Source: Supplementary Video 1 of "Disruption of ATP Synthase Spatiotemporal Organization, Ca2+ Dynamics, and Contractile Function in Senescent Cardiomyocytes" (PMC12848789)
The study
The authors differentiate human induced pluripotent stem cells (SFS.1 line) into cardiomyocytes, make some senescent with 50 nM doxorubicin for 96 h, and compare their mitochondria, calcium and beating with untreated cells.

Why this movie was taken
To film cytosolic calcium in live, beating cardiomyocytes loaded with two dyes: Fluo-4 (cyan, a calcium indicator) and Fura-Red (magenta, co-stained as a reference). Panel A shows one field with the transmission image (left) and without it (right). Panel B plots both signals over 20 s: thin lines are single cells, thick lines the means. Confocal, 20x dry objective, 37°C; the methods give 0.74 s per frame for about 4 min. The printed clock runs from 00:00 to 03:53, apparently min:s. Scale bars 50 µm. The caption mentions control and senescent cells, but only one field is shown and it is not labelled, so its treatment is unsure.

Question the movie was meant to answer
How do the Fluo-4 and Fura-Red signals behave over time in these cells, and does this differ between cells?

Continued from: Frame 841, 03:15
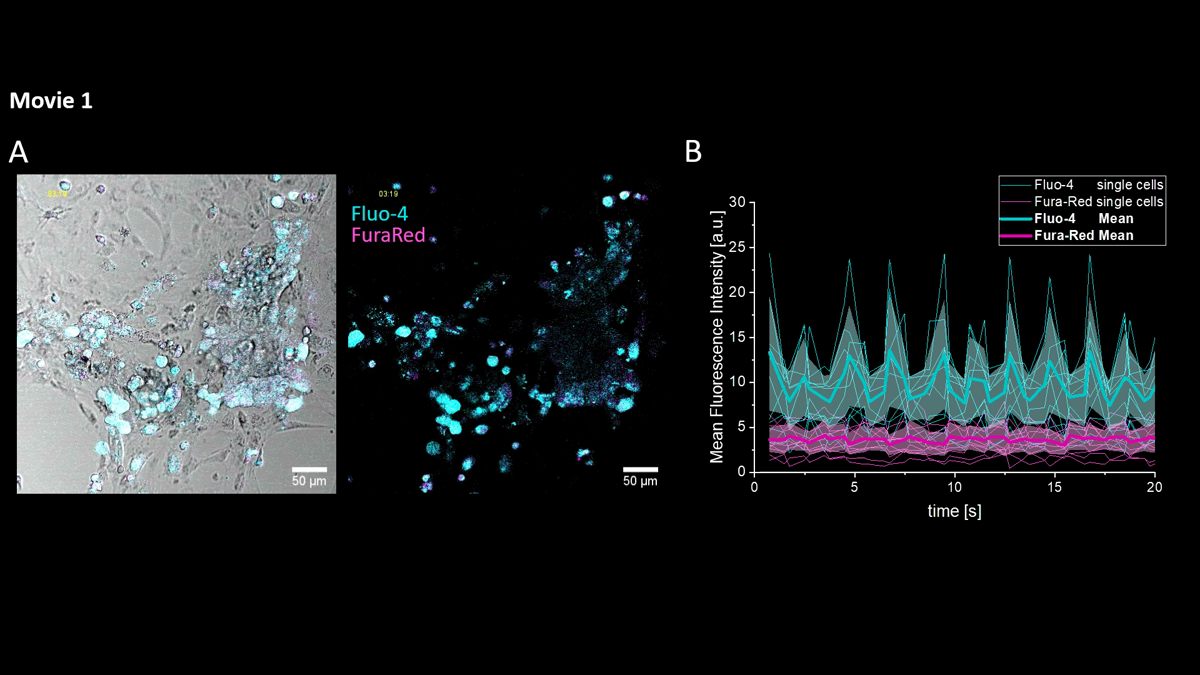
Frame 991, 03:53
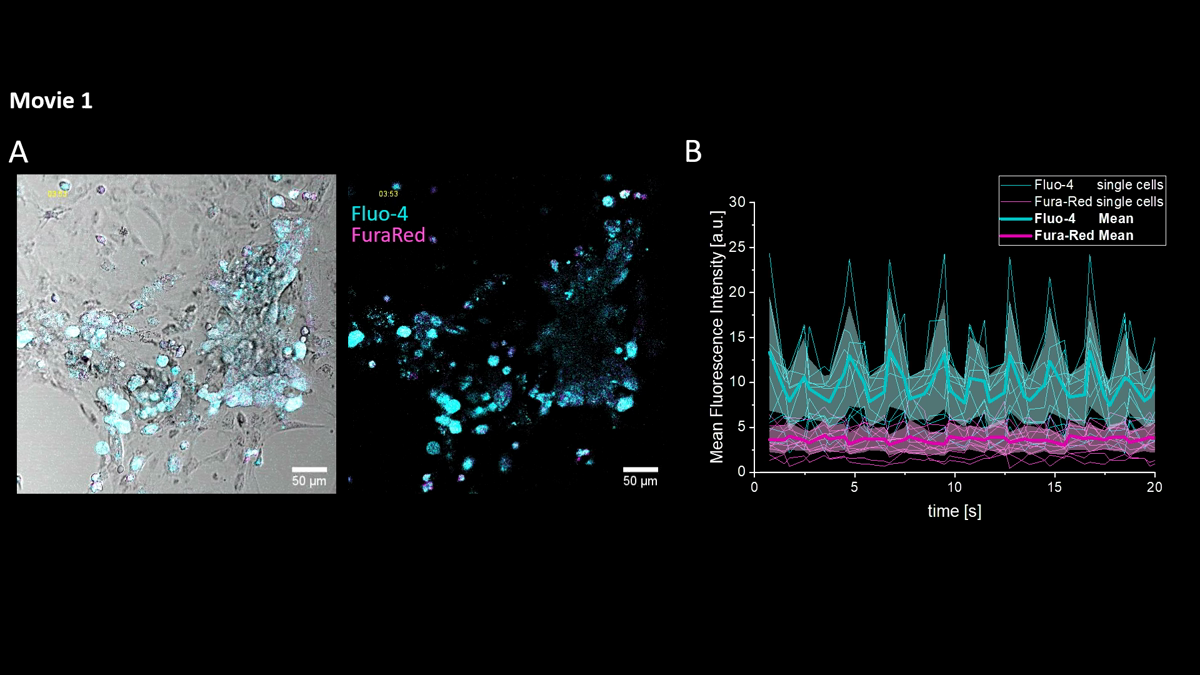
The large island begins another calcium release as filming ends, so its excitability and sarcoplasmic reticulum stores have lasted almost four minutes. Beats in the last half-minute come about 2.6 s apart, so there is no slowing. After a quiet phase, Fluo-4 rises through the upper arm and upper core, and the oval cell there becomes distinct again. The lower band has barely begun to rise, keeping its Fura-Red tint beside a compact corner cell.

This is the same order as in the earlier beats, with the arm ahead of the band. A lead that returns so regularly fits a pacing region in the arm with slow or delayed spread to the band better than sampling chance, although no electrical recording shows where each beat starts. The speckled-rim cell below the arm and discrete cells at the island's inner edge blur at the same moment, so contraction has probably begun there too. Filming stops at this image, which is held to the end, so recovery from this beat is not seen.

The loose cluster away from the island brightened strongly in the preceding beat, one step after the band's peak. The brightest rounded cells show no clear transient. The field therefore combines rhythmic and apparently unresponsive cells, but without a treatment label or comparison field it cannot show what senescence changes.

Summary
The large island behaves as a beating cardiomyocyte tissue. Each action potential should admit calcium and trigger sarcoplasmic reticulum release; calcium on troponin then drives shortening until SERCA and sodium-calcium exchange clear it. The first filmed cycle (00:00–00:02) fits this: Fluo-4 rises along the lower band, Fura-Red fades and the corner cell broadens, then all three reverse. About 82 such beats follow one another over 233 s, on average 2.8 s apart (about 21 per minute). Spacing wanders between roughly 2.6 and 3.1 s, and peak and resting Fluo-4 in the band drop by only about 3%, so release, relaxation and ionic recovery last without run-down. The upper arm brightens before the lower band in nearly every beat, usually by one 0.7 s step. Its Fura-Red signal falls as its Fluo-4 rises, so this is probably a real transient and not only movement. A loose cluster away from the island also pulses, usually with the band but not on every beat. The brightest rounded cells never show a clear transient. Pumps evidently have enough ATP for this rhythm, though its source is not shown.

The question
Partly answered. Cardiomyocytes in the island raise and lower Fluo-4 about every 2.8 s, while Fura-Red changes little on average and fades locally at peaks (00:00–00:02, 01:20, 03:19). The plotted mean cycles between about 8 and 13, and the Fura-Red mean, near 4, dips by about 6% at Fluo-4 peaks. The plot's peaks look 2 s apart, but its samples match the first 28 s or so of this film, so its time axis appears compressed. Cells do differ: some plotted traces exceed 20 while others barely rise, regions fire at different times, and the brightest rounded cells stay steady throughout. Loading, focus and saturation could produce part of the amplitude spread. Sampling at 0.74 s cannot resolve upstroke or decay within a beat. Control and senescent cells cannot be compared, because one field of unknown treatment is shown.

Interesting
First, the upper arm leads the lower band, about 180 µm away, by several tenths of a second or more. Line scanning can account for at most about 0.3 s of this, and ordinary conduction in iPSC-cardiomyocyte sheets (roughly 10–30 cm/s in other work [PMC13349655]) would need only 1–2 ms. The arm may pace the island through weakly coupled cells, or a slow calcium wave may cross it; confidence is high in the order, low in the cause. Fast voltage and calcium imaging, connexin-43 staining and a gap-junction blocker would separate these.

Second, the brightest rounded cells keep high Fluo-4 without pulsing, and their neighbours keep beating. They may be calcium-overloaded but electrically uncoupled, or non-cardiomyocytes that loaded heavily; confidence is low, and part of their signal is saturated. Lower detector gain, a viability dye, ionomycin calibration and troponin staining would help.

Third, the loose cluster peaks in the same image as the band in about three quarters of its beats, against about one quarter expected by chance, yet it shows only some 66 clear beats to the band's 82. Intermittent conduction through the cells between them is likely, though missed peaks at this sampling rate could mimic it. Pacing the island while recording the cluster at high speed would test this.

